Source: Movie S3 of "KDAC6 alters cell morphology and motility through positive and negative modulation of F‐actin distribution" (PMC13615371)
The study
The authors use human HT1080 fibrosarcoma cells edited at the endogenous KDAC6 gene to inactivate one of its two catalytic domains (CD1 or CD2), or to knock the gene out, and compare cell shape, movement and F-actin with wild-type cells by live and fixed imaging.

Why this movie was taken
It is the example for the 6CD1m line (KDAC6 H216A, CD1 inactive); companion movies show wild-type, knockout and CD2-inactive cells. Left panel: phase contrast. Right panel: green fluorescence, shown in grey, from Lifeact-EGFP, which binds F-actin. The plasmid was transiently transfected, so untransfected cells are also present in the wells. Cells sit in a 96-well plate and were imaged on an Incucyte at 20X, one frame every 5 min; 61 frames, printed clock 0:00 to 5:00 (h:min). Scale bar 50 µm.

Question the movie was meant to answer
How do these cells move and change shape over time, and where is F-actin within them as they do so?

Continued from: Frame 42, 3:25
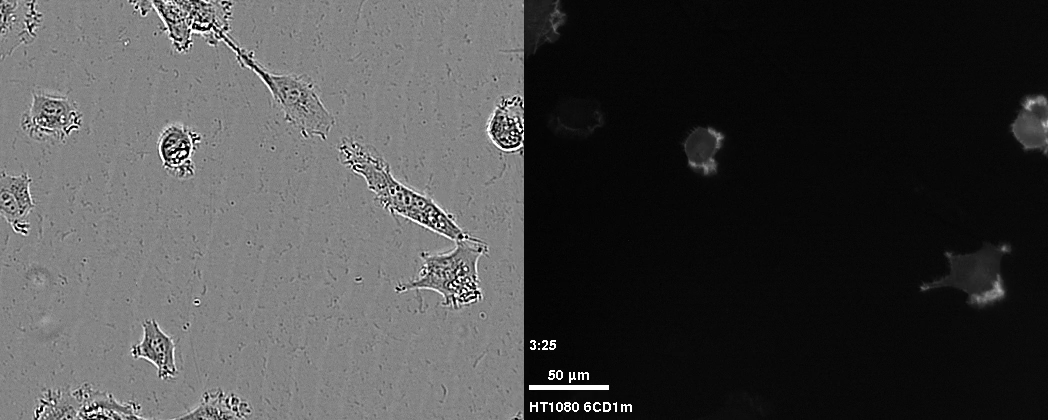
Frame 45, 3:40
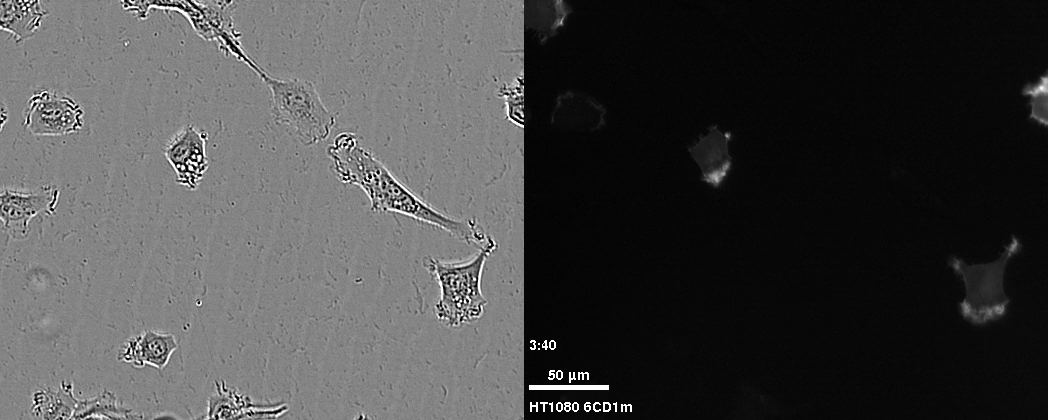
The central cell turns: it drops its last sideways tail and commits its main front straight down. The rear spike recoils about 16 µm by 3:30 and is absorbed into a bluntly spiked margin by 3:35. Over the same time Lifeact-EGFP in the lower front breaks into clusters around a dim gap, then rejoins as a ruffled band across the lower edge, which advances about 10 µm overall. Losing the side anchor probably let the body realign between this front and the opposite upper corner, which lengthens about 7 µm with its F-actin tip intact. A new F-actin tuft appears at the upper-left corner by 3:40.

The right-hand untransfected cell recoils from that corner by roughly 20 µm at 3:30, but re-extends to it by 3:40, ruffled. Contact repulsion, if it acted here, was therefore brief.

The upper-left cell resolves its split front into one compact lower F-actin cap, which advances about 9 µm. The right-edge cell's F-actin-rich upper ruffle spreads upward, and the small lower-left cell swings its ruffled end sideways.

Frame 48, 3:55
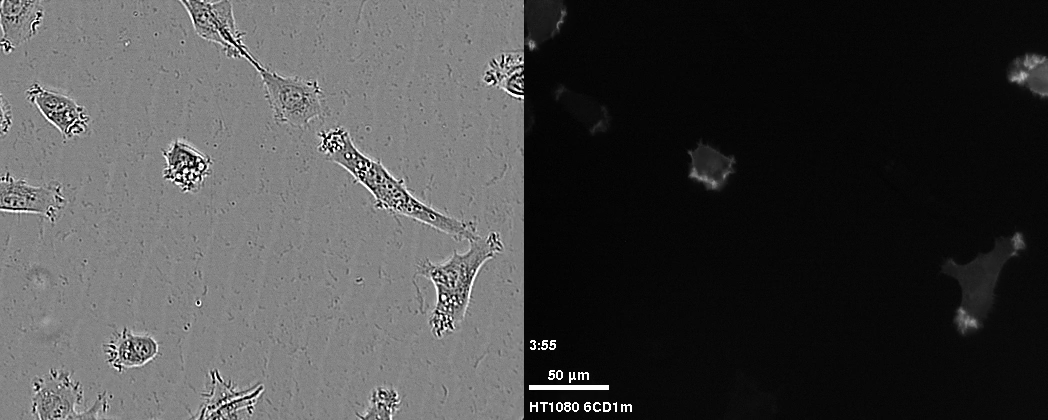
The central cell does not keep the broad downward front suggested at 3:40; it becomes bipolar and stretches more than it travels. Lifeact-EGFP still spans the lower edge at 3:45, then gathers at its lower-left corner by 3:50, leaving a narrow, F-actin-rich end about 7 µm further out. The opposite tip holds its position while its F-actin widens into a ruffle. The upper-left corner extends about 7 µm but then dims, and an F-actin focus between the upper corners disappears by 3:55. The two dominant ends probably outcompete these sites, with tension between them narrowing the body.

The right-hand untransfected cell's end tapers again at the central cell's ruffling tip while its far end ruffles and extends, again compatible with brief, one-sided contact inhibition.

The upper-left cell loses its compact cap: its rear draws in about 8 µm, then F-actin spreads along the lower margin and into several corner spikes. The dimmer cell nearby elongates with faint F-actin at both ends. The right-edge cell advances over 10 µm behind folded F-actin ruffles.

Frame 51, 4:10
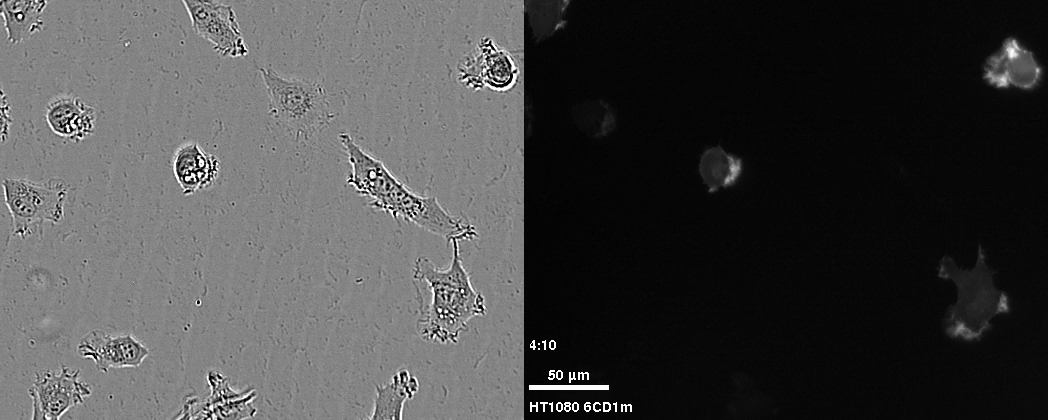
The central cell loses the bipolar state of 3:55 as one dominant end gives way and side protrusions start. Lifeact-EGFP at the upper tip condenses into a small spot by 4:00, as F-actin appears low on the right side. By 4:05 the tip has lost more than half its brightness and has already drawn in by about 7 µm; by 4:10 it is displaced a further 19 µm or so, leaving a thin spike against its neighbour. Lost actin assembly may thus accompany release under cortical tension as easily as cause it. The right-side focus becomes a lobe, the upper-left corner re-forms a smaller one, and F-actin broadens along the lower edge.

The bridge between the lower spindle and the flatter cell parts by 4:00, and the flatter cell stays spread while the spindle's freed end ruffles. The right-hand untransfected cell loses its far ruffle as the flatter cell spreads down to it at 4:05, then retracts about 16 µm, compatible with contact inhibition.

The upper-left cell extends a left spike by 4:05, then withdraws it and rounds behind an F-actin cap on its right side. The dimmer cell also rounds. The right-edge cell advances roughly 15 µm behind a lobed F-actin-rich front, its body rounding as its rear comes in.

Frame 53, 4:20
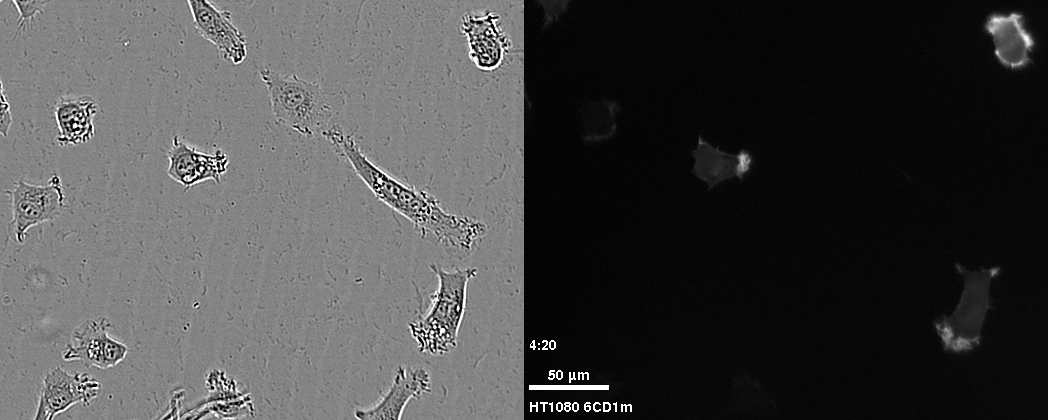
The central cell drops its right-side protrusion and returns to one lower front with an anchored, two-cornered rear. Its upper spike leaves the neighbour and recoils about 14 µm by 4:15, completing the withdrawal that began by 4:05. The Lifeact-EGFP-rich side lobe, which looked like a replacement front, shrinks to a tip by 4:15 and is gone by 4:20. F-actin gathers in the lower-left ruffle, which advances about 7 µm, leaving small foci at the rear corners. Contractile tension probably narrows the sides.

The right-hand untransfected cell broadens its ruffled lower end once that contact is lost, and its opposite end re-extends to the flatter cell. Any inhibition at that flatter-cell contact was therefore brief.

The right-edge cell turns upward: its F-actin-rich side lobe shrinks as the upper front spreads, and the whole cell moves roughly 15 µm. The upper-left cell respreads from its rounded state, narrowing its F-actin cap onto a forward extension while spikes hold the rear.

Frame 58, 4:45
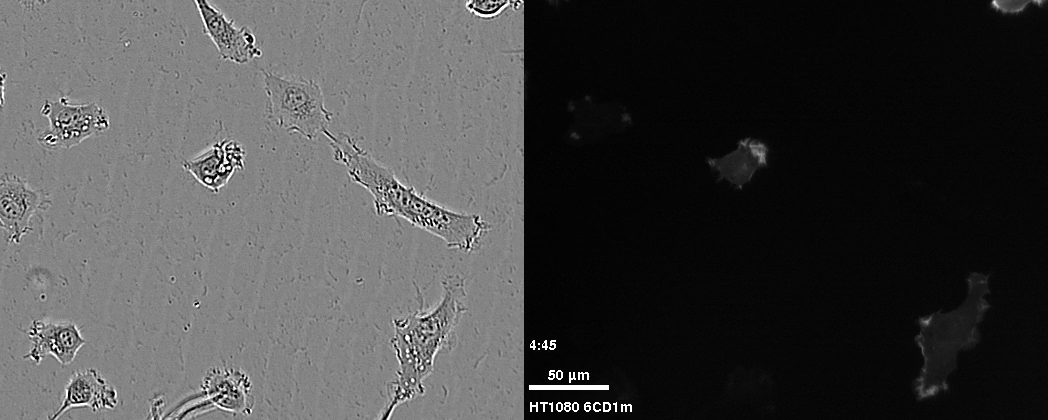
The central cell trades its compact lower front for a longer, more widely spread shape after an untransfected cell below extends up to its front at 4:25. One rear corner comes in by 4:30, while Lifeact-EGFP shifts from the lower edge to the left side. By 4:35 a narrow F-actin-tipped process extends past the contact, and by 4:45 the lower end has gained about 30 µm. The opposite end first draws in roughly 10 µm, then re-extends with weak F-actin. Contact may have redirected actin assembly sideways without stopping advance. The lower neighbour's ruffled end instead tapers to a thin process by 4:35, again compatible with one-sided inhibition.

The right-hand untransfected cell's ruffled contact end likewise narrows to a tether after 4:25 as its body draws back and broadens, leaving the junction with its flatter neighbour under probable tension.

The upper-left cell extends and withdraws a left process, rounds by 4:40, and turns its F-actin cap up and right. The dimmer cell spreads with faint F-actin at both ends. The right-edge cell leaves upward, its F-actin-tipped process recoiling roughly 24 µm after 4:40.

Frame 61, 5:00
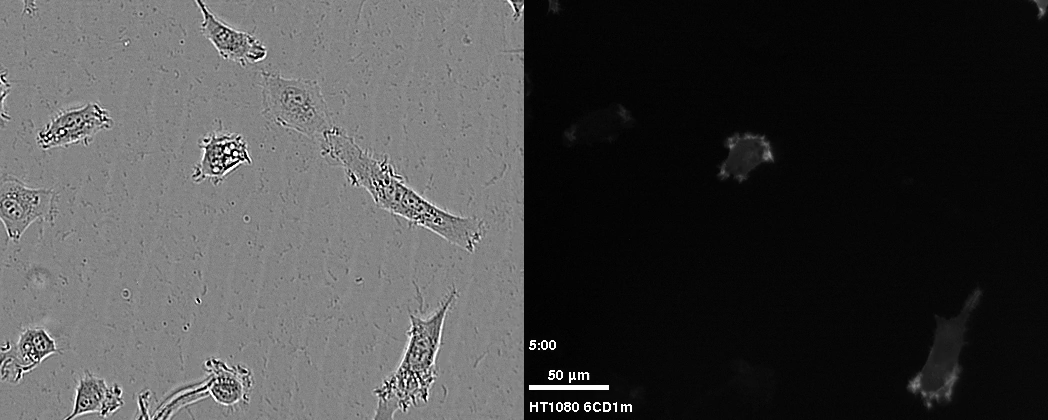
The central cell ends the movie by rebuilding one downward front. Its left-side Lifeact-EGFP has gone by 4:50, leaving a smooth, concave margin, while F-actin gathers in separate foci on the right side and at the lower corner. The untransfected cell below has pulled its tether away by 4:50, which may free that end to widen. By 5:00 ruffled F-actin lines the lower end, which has gained only about 5 µm; the opposite end thins to a dim tail and comes in by about 10 µm. Actin assembly is probably confined to the front again, with contractile tension drawing in the sides.

The right-hand untransfected cell's tether broadens into a ruffled foot by 4:50, so tension did not break that junction; its far end tapers instead.

The upper-left cell withdraws its left process and rounds beneath an upper F-actin cap by 4:55, then respreads with F-actin at several corners, losing its single front.

These CD1-inactive cells thus polarise, repolarise and release tails for five hours; whether their rates differ from wild type needs many tracked cells of each line.

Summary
These HT1080 cells crawl by assembling actin in peripheral ruffles while adhesions hold the opposite end until tension, probably from actomyosin, pulls it free. The central Lifeact-EGFP cell began with F-actin around much of its rim (0:00), elongated by 0:05 before touching a neighbour, stretched between two ends by 0:25 and chose one front by 0:50. From 1:15 to about 3:15 it moved toward the lower right in stretch-and-release cycles, with tail recoils of 15–32 µm within 5 min (largest 2:30–2:35). It became a tripod at 2:45, turned downward at 3:40, became bipolar at 3:55, lost a side lobe by 4:20 and rebuilt a lower front by 5:00, ending roughly 150 µm from its start. Its total Lifeact signal changed by less than a fifth, so local dimming mostly reflects redistribution rather than bleaching. The upper-left cell travelled about 130 µm, alternately rounding and respreading as its F-actin front shifted around its margin. Untransfected cells also extended, tapered and recoiled. Contacts sometimes preceded retraction, but some held as stretched bridges and many re-formed.

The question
The movie answers this clearly for a few cells. They move intermittently, switching between compact, bipolar, tripod and elongated shapes. F-actin is enriched in peripheral ruffles, mainly at the front (1:55, 3:40, 5:00), but also at rear tips and competing corners (1:55, 2:45), above a weaker, diffuse interior. Lost protrusions lose this enrichment, and new ones gain it.

It answers only partly for the line. Few cells carry Lifeact-EGFP, its signal partly reflects expression and thickness, and fine filaments or stress fibres are not resolved. CD1 activity is not required for polarity or crawling. In vitro, the same H216A mutation leaves cortactin deacetylation intact (PMC13278358), so one link to branched actin may survive here. In the wild-type companion movie, two Lifeact cells also ruffle, carry F-actin at their fronts and reverse. Over 4 h their paths (about 155–200 µm) resemble those of the two bright cells here (about 190–210 µm), but they end only 23–33 µm from their starts, against 110–150 µm. Two cells per line from single fields cannot show that CD1 loss raises persistence.

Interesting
1. The central cell's rear repeatedly restarts F-actin-rich protrusion (1:55, 3:05), yet these tails still recoil. Before five recoils (ending 1:30, 1:50, 2:05, 2:35, 3:15) the tip's Lifeact signal had risen, not fallen, in the preceding 5 min; at 4:05 one tip dimmed, but only as it was already withdrawing. Tension overcoming adhesion is therefore more likely than loss of actin assembly, though 5-min frames may miss a brief fall. Test: faster imaging of Lifeact with paxillin, plus local Rac activation or inhibition.

2. The upper-left cell travels while rounded behind an F-actin cap (1:50–1:55, and about 24 µm from 2:35 to 3:00, at least as fast as its average). It may use weak adhesion with a persistent front. The movement is clear, the mechanism a guess. Test: adhesion and traction imaging, with Arp2/3 or ROCK inhibition.

3. Net travel differs widely: about 130–150 µm for the two bright cells, but only about 15 µm for the dim former partner and 30 µm for the elongated untransfected cell. Long shape, contacts or Lifeact expression could contribute; in mesenchymal stem cells, Lifeact altered both distance and directionality in a dose-dependent way (PMC6397297). The difference is clear, but the sample is far too small to choose. Test: track many cells against Lifeact level, shape and contact time, with an EGFP-only control.

